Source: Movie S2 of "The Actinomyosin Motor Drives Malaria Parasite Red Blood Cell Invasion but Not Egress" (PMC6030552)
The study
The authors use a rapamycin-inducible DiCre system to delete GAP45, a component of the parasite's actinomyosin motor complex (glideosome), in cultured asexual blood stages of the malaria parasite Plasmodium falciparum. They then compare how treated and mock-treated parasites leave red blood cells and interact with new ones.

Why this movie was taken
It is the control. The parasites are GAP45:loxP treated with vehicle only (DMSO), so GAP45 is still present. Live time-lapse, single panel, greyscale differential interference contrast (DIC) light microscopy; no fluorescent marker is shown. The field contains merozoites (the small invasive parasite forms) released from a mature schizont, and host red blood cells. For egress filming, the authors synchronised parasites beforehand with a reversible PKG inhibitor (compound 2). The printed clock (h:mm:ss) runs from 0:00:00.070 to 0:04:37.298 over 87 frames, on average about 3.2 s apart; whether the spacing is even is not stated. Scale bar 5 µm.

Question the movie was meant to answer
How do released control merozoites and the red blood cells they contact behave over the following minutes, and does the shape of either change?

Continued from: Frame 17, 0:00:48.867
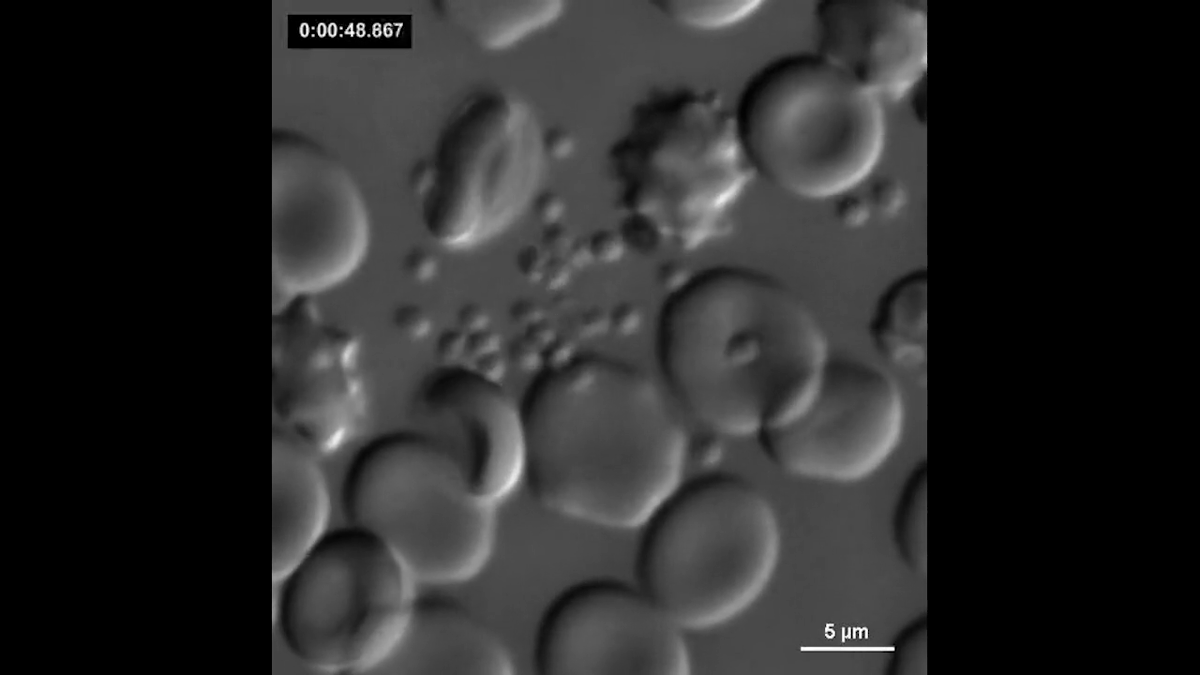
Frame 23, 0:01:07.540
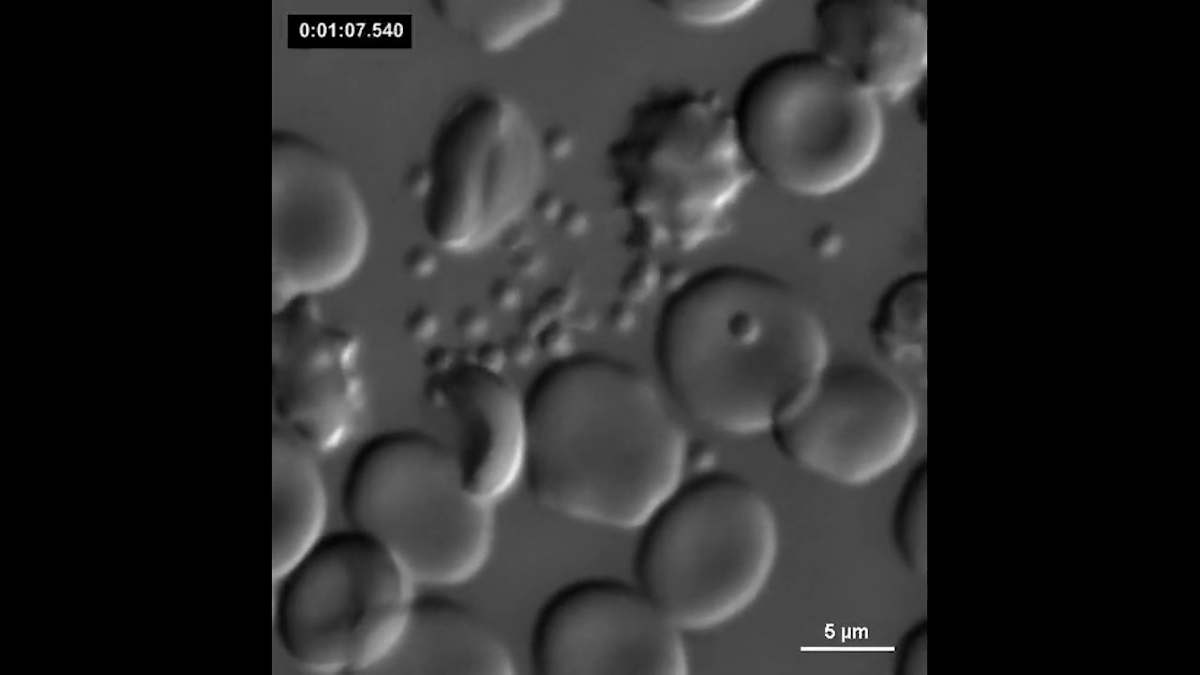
The curved red cell just below the brood is probably now being deformed by merozoites. Its smooth, domed upper end became pinched and angular at 55.7 s, as parasites met it, and stayed narrowed at 58.7 s. By 67.5 s it has partly rounded, with several merozoites still clustered there. Adhesive contact plus motor-driven pulling would explain such a local change, but this cell was already bent and a small roll could contribute. I see no entry.

The lone merozoite on the large right-hand cell has kept its place to within about 1 µm for nearly 20 s and now looks compact and round. Firm attachment fits, perhaps with a change in its orientation, but the host stays smooth. The body at the central cell's upper rim was gone by 58.7 s, leaving the contour intact, so that contact was transient.

The upper-left cell has held nearly the same ridged pose, with the merozoite still beside its outer margin. This long quiet phase means the ridge alone need not signal active pulling.

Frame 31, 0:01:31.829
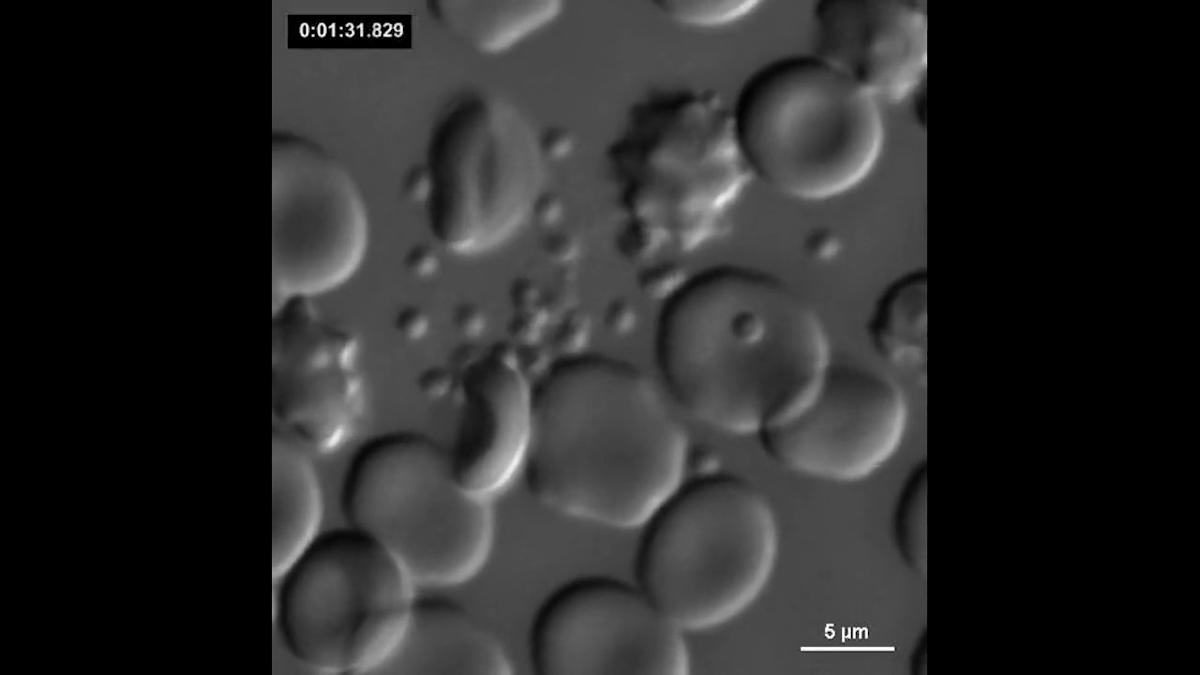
The curved red cell just below the brood has settled into a new, stable pose with merozoites still on it. The hooked upper end it had before 55 s has not come back: since about 70 s it has been a plain bean shape, and between 82 and 92 s its outer face shifted by only a few tenths of a micrometre. Merozoites sit at its tip and on its shoulder throughout, so adhesion persists without fresh pulling. The earlier change may have been a parasite-driven shove that rolled the cell over, or simply a roll.

The lone merozoite on the large right-hand cell has barely moved, within about half a micrometre since 62 s, so firm attachment now looks more likely. The merozoite at the upper-left cell's outer margin has also stayed put since 46-49 s, while its host keeps the same ridged pose. Two hosts therefore each hold a long-lived attachment and neither is being deformed.

Elsewhere contacts remain reversible: several merozoites lined the upper-left cell's inner margin at 76.5 s and then dispersed without altering its pose, while one reached the central cell's upper rim at 79.5 s and soon left. I see no entry.

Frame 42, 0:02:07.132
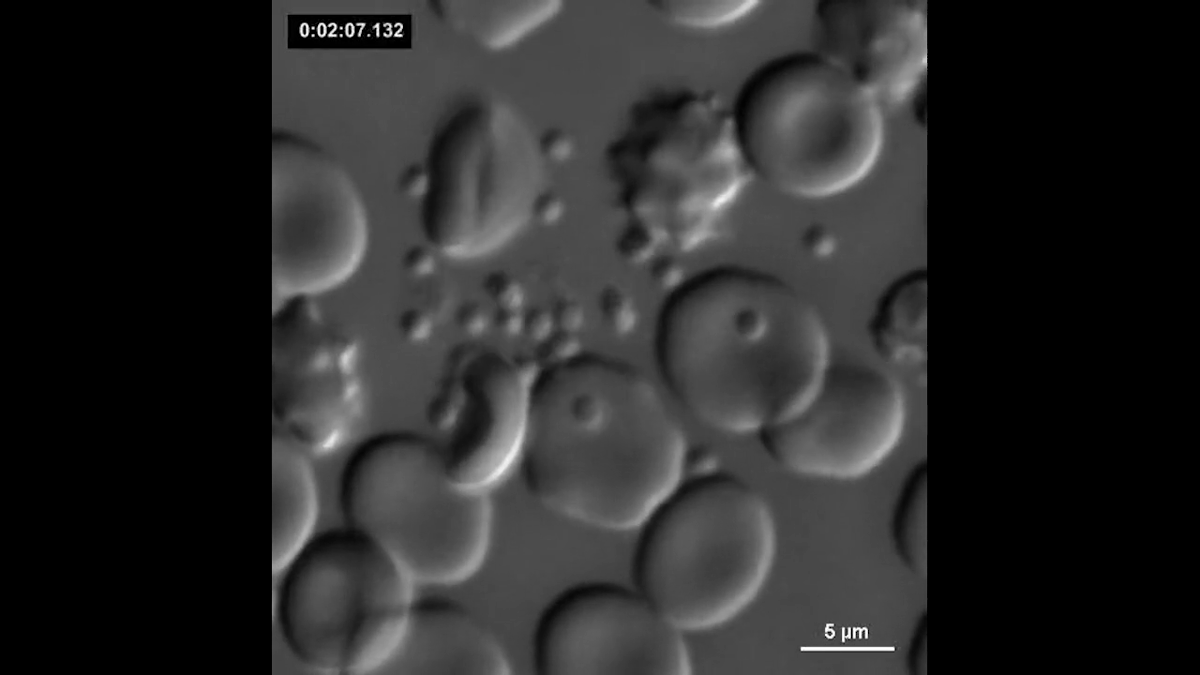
The large central red cell has gained a merozoite on its face, and this contact is lasting longer than earlier ones there. The parasite sat at the cell's upper rim from 104.4 to 114.2 s, then moved inward by about 3 µm in 13 s. It may have come from the large right-hand cell, where a second body appeared at 98.1 s. A pause followed by inward travel could be gliding by the actin-myosin motor, but a loosely bound parasite could roll or diffuse as far. The host's face became briefly uneven beside it at 120.8 s, suggesting mild local pulling.

The curved cell's lower end swung by almost a micrometre between 120.8 and 127.1 s as merozoites gathered along its concave side. Pulling is possible, but the cell rocked by over half a micrometre around 95 s as well, so a small roll explains this equally well.

The right-hand cell's lone merozoite still holds its place without sinking in, so firm attachment has not led to visible entry. The merozoite on the upper-left cell's outer margin is likewise unmoved and its host stays quiet, and no smooth cell has turned spiky.

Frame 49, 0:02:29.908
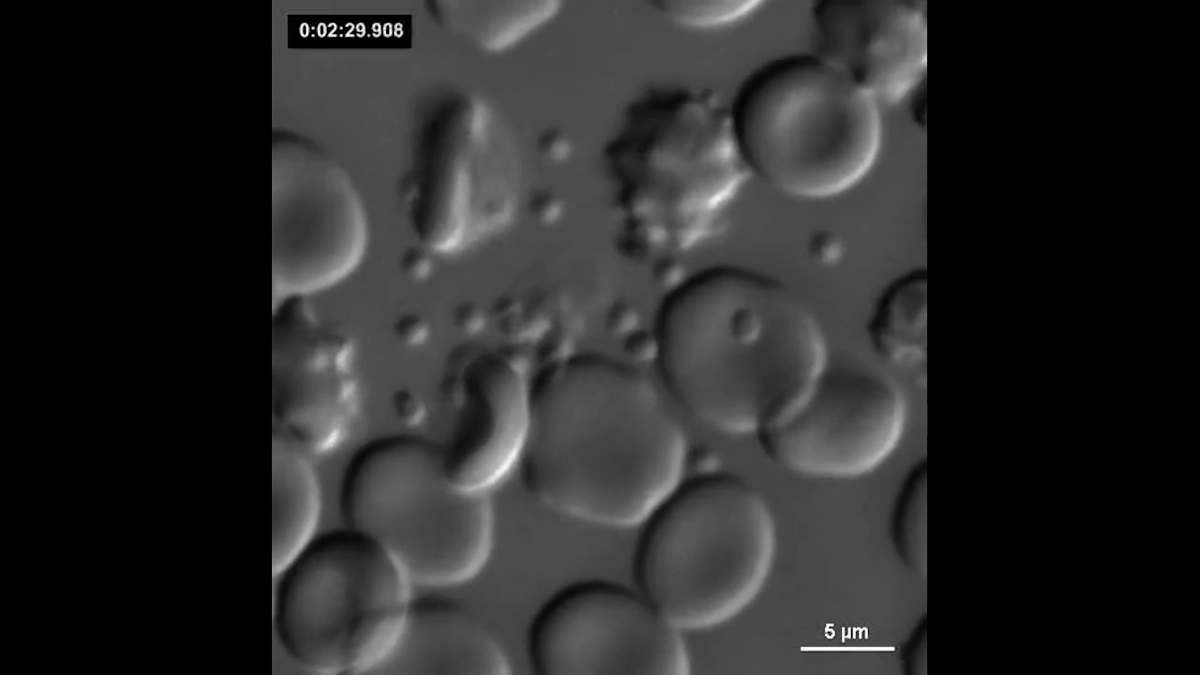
The upper-left red cell has been strongly deformed again, and it now carries two candidate pullers. One merozoite has sat on its outer margin since 46-49 s. A second, probably a free parasite seen near the spiky cell at 130.3 s, crossed to this host, where a small body lay on its lower face at 136.8 s and shifted about there. The cell barely reacted for about 10 s; then, between 146.7 and 149.9 s, it narrowed, swung about a micrometre and buckled into a steep ridge with an angular lower corner. The marginal merozoite moved about half a micrometre with it and is merging into its dark edge, so it is fixed to the host and not to the substrate; the second body remains beside the fold. Abrupt buckling fits adhesins gripping while the actin-myosin motor pulls, though tipping may add to it.

The central cell's merozoite crossed its face, reached the right margin by 133.5 s and then moved into the gap beyond, so that longer contact was still reversible and left the host smooth.

The curved cell keeps its bend although one parasite has moved off its concave side. The right-hand cell's merozoite now looks oval and slightly fainter, perhaps reorienting, but no entry is visible.

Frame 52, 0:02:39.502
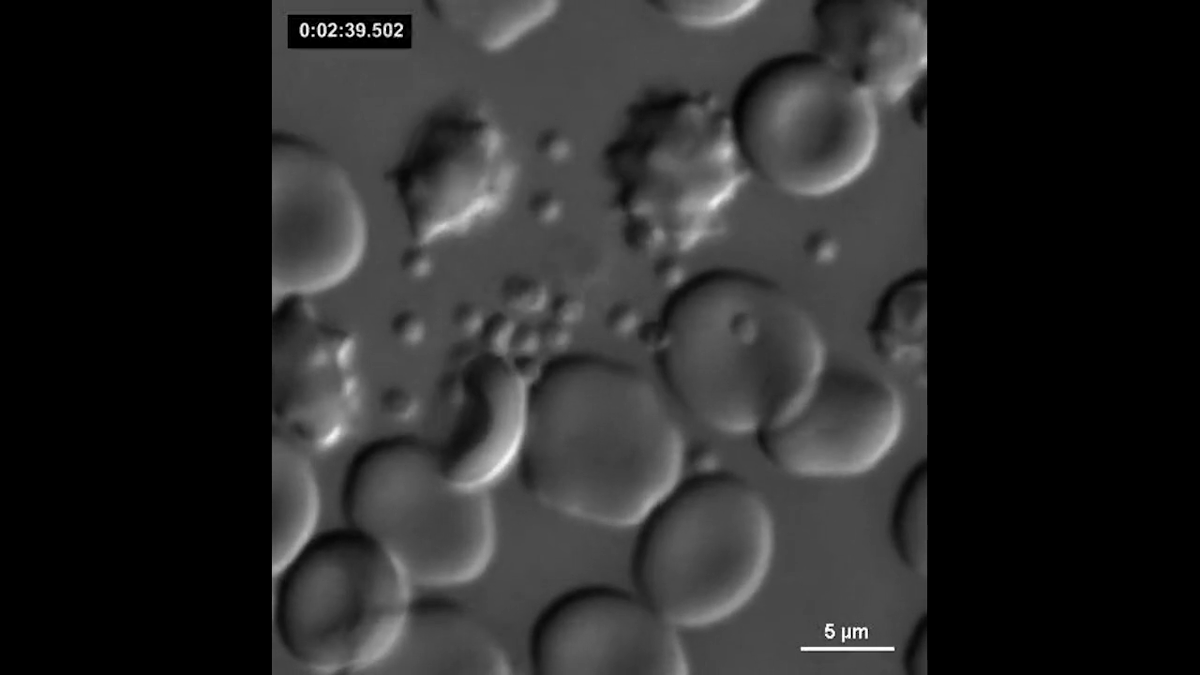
The upper-left red cell has become an echinocyte, the first smooth host here to do so. It was still ridged at 153.0 s, with a small body visible on its lower face. By 156.3 s it was contracting and turning knobbly, and by 159.5 s it was a compact cell with pointed projections. Tipping cannot explain this, so its earlier buckling was more likely a genuine response to a parasite. The merozoite that had held its outer margin for about 100 s can no longer be distinguished from 153.0 s on: it may have entered, or the contracting cell may have shifted over it. In other work, echinocytosis follows rhoptry discharge, and it also occurs when the motor is blocked and nothing enters (PMC4344246), so it does not prove entry. The second small body is now lost among the folds. The merozoite at the lower corner remains outside and barely moved.

On the large right-hand cell, the long-attached merozoite is shrinking in place. Since 149.9 s it has become smaller and markedly fainter without moving, while neighbouring merozoites stay sharp, so whole-field focus is not the cause. This is what an end-on parasite starting to sink into its host would look like. That host stays smooth, and the curved cell keeps its bend.

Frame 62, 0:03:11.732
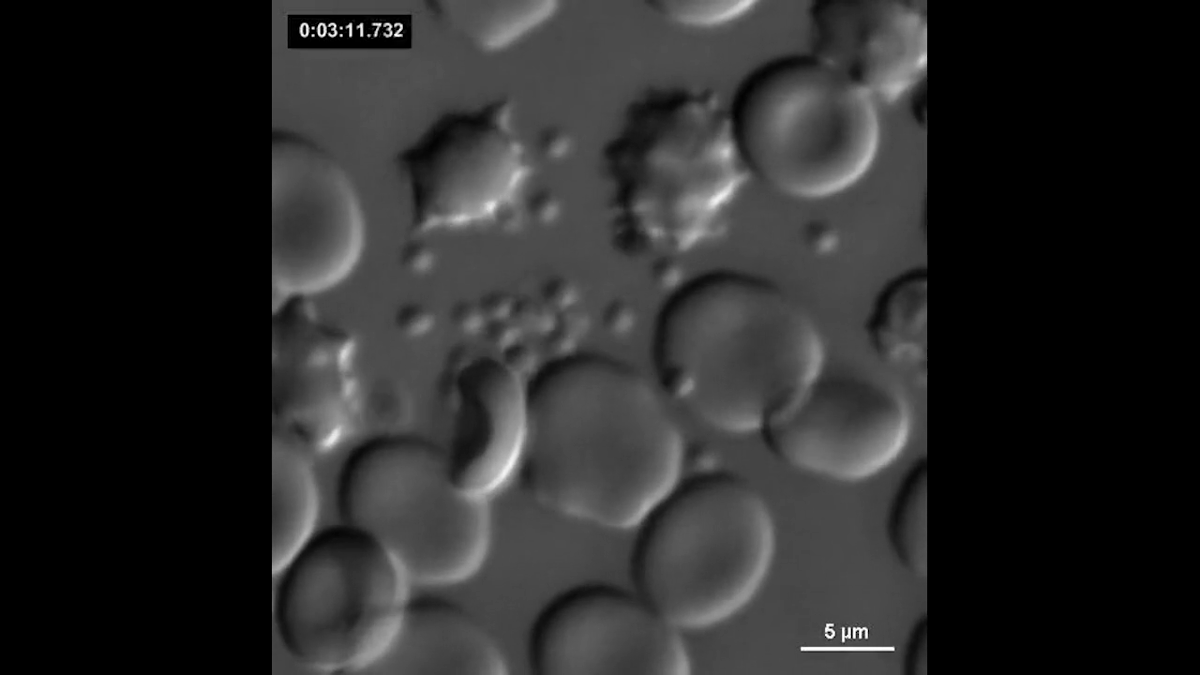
The lone merozoite on the large right-hand red cell has probably entered. Having kept its position for well over a minute, it went on shrinking from the oval body of 159.5 s to a small pit-like mark by 169.4 s and a dot at 175.8 s, and was nearly gone by 182 s, about 30 s after the fading began. The mark closed in on one spot, whereas merozoites nearby lost only about a tenth of their contrast, so neither field defocus nor drifting off explains it well. A parasite driven inward end-on by its motor, with the host membrane closing behind it, does. In other work internalisation averages 10–11 s (PMC4344246), so this one would be slow, and no internal parasite is resolved, so entry stays an inference. This host has not buckled or spiked; in other work spiking follows most, but not all, invasions. Another merozoite moved down its left margin and onto its edge.

The upper-left echinocyte's projections sharpened into longer spicules while its face smoothed, so the host's response is still developing over half a minute. A small body reappeared intermittently at its lower margin, so one parasite is probably still outside; the one formerly on its outer margin has not reappeared. The curved cell keeps its bend without spiking, despite merozoites clustered at its tip.

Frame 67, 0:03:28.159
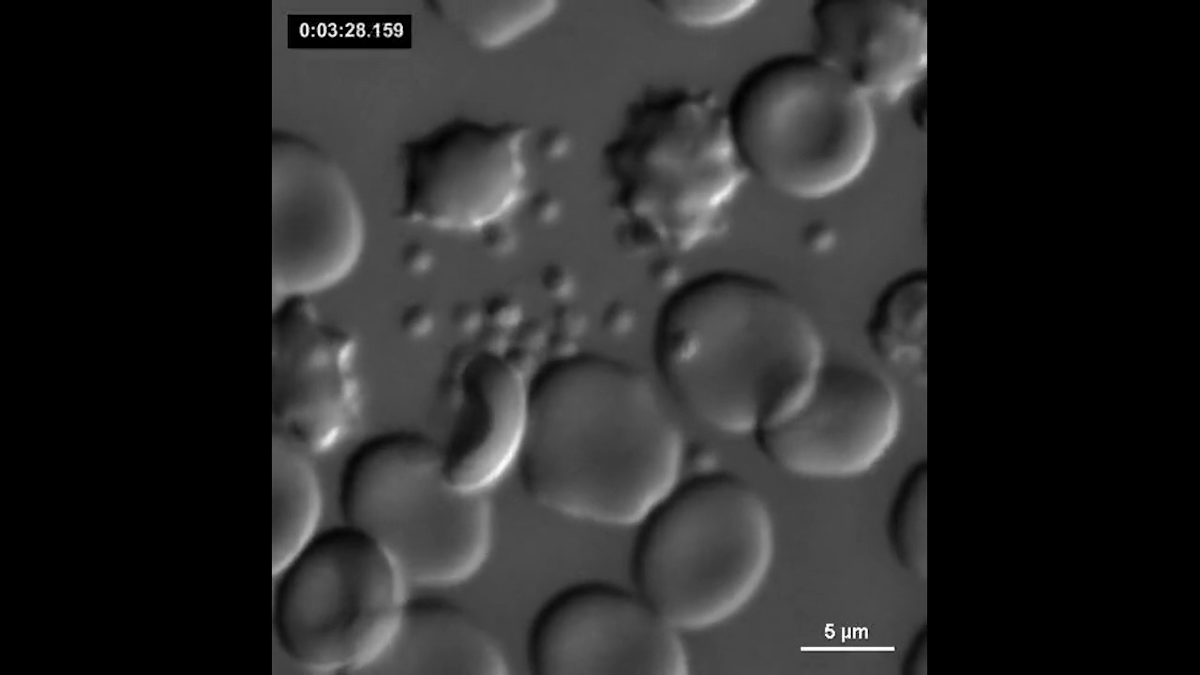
A second merozoite on the large right-hand red cell is still moving over the host without being fixed to it. It stayed near the left margin until 205.0 s, then lay a little over a micrometre further up and inward by 208.2 s. Gliding, or rolling while loosely bound, could explain that step, and such mobility argues against a formed tight junction. The host does not buckle; the shading near its lower edge matches the smaller cell sliding further beneath it. The parasite that sank from view on this cell's face has not reappeared there or been seen leaving, which supports entry, although no internal parasite is resolved.

The upper-left echinocyte remains crenated, although its spicules look shorter and its outline broader, so recovery may be starting or the cell may have rolled. A merozoite has stayed just outside its lower margin since 194.9 s, so at least that one has not entered.

The curved cell keeps its bend, with merozoites shuffling at its tip, and neither it nor the right-hand cell has spiked.

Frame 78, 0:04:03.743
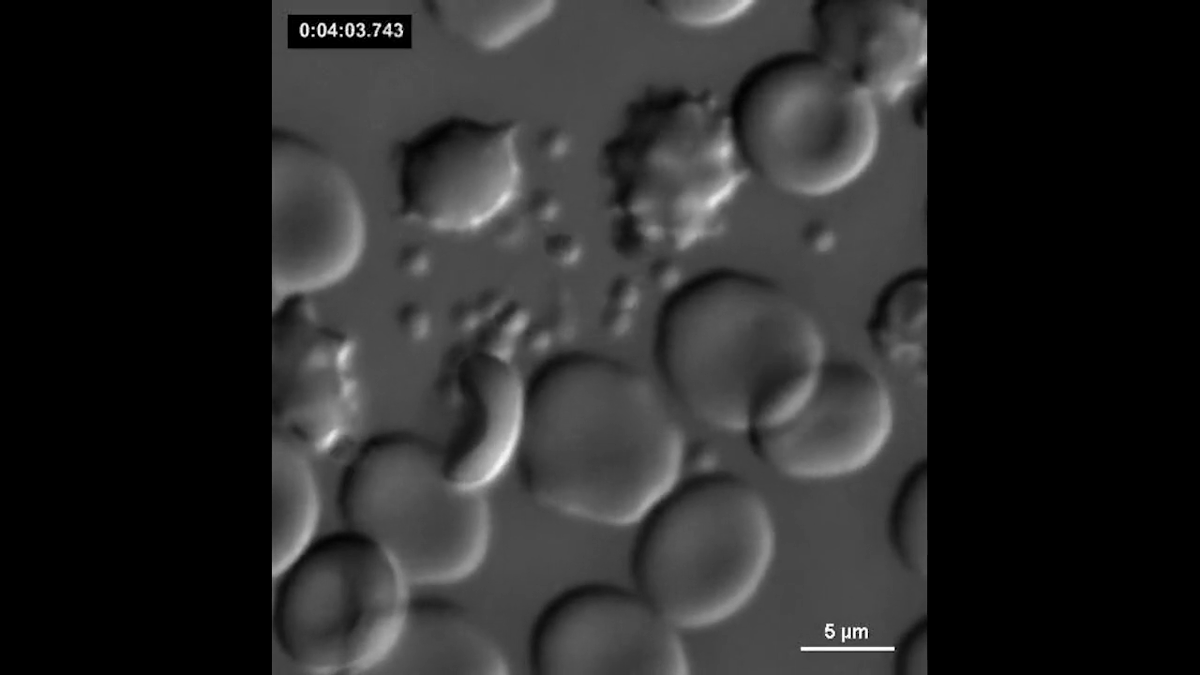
The upper-left host is probably beginning to recover from echinocytosis. About 85 s after it first spiked, its spicules along the right and lower margins have shortened and its outline is rounder and smoother, though sharp corners persist. This continues the change I first saw at 208 s and makes rolling alone a weaker explanation. Restored ion and water balance could underlie it. In other work hosts stay spiky for 5–10 minutes before regaining their shape (PMC4344246), and recovery does not prove a parasite is inside, since none is resolved.

Other contacts remain mobile. The second merozoite on the large right-hand cell had left its face by 211.4 s, when one, probably the same, lay on the central cell's rim nearly 3 µm away; it stayed there until about 224 s and then moved off among the brood. A blurred body hovered over the smooth cell below the curved one, was clear on its face at 237.4 s, and from 240.5 s lay at its outer margin, without buckling it. The curved cell keeps its bend beneath clustered merozoites. The right-hand cell has not spiked in the minute since its parasite sank from view and shows no resolved internal parasite, so entry there remains probable, not proven.

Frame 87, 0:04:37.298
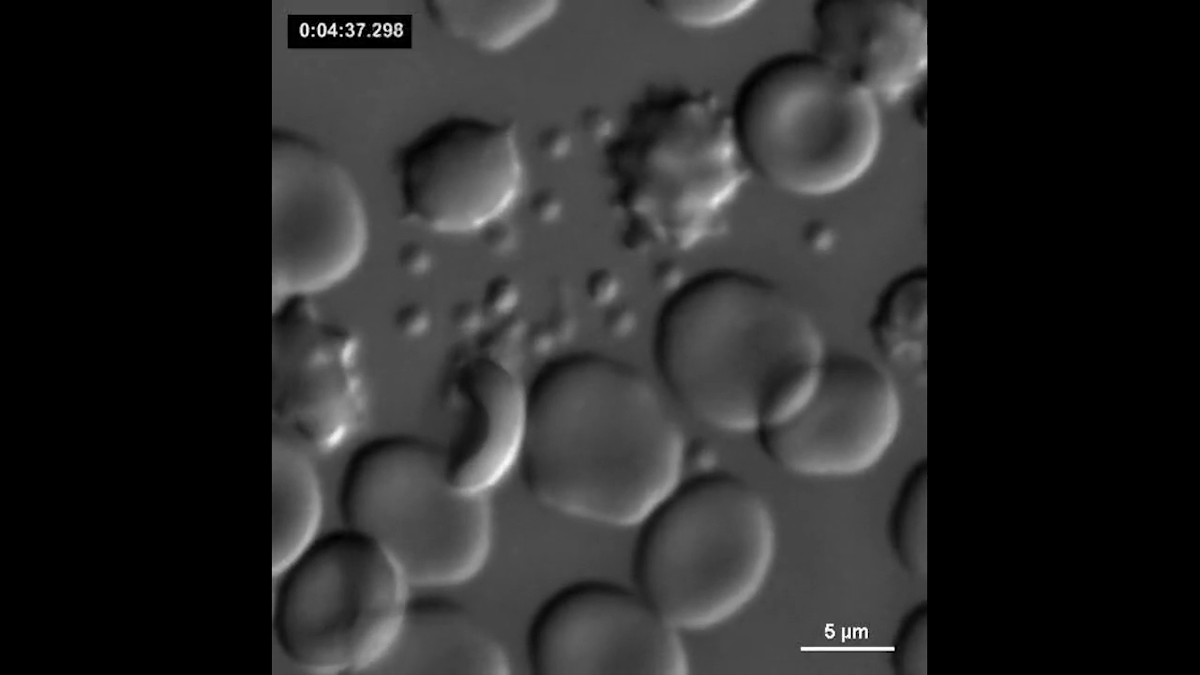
The upper-left host's recovery has slowed. Its face is a little smoother than at 243.7 s, but the sharp upper-right corner and small points on its left side persist about two minutes after spiking began. The host has therefore regained much of its rounded shape without completing recovery, presumably because ion and water balance is only partly restored. A blurred merozoite remains just outside its lower margin, the one that sat on its outer margin before spiking has not been seen again, and no internal parasite is resolved.

The curved cell holds its bend while merozoites regroup at its tip, with no new buckling. A bend this stable under changing contacts is probably largely the cell's own shape or pose.

Many merozoites remain outside. Some shift by microns in changing directions, as in diffusion, while others hardly move and are probably stuck to the substrate. In other work, invasive capacity fades within minutes of release. The right-hand host stays smooth where its parasite sank from view, so the clip ends with strong, local host deformation, one echinocyte and one probable entry under GAP45-positive conditions.

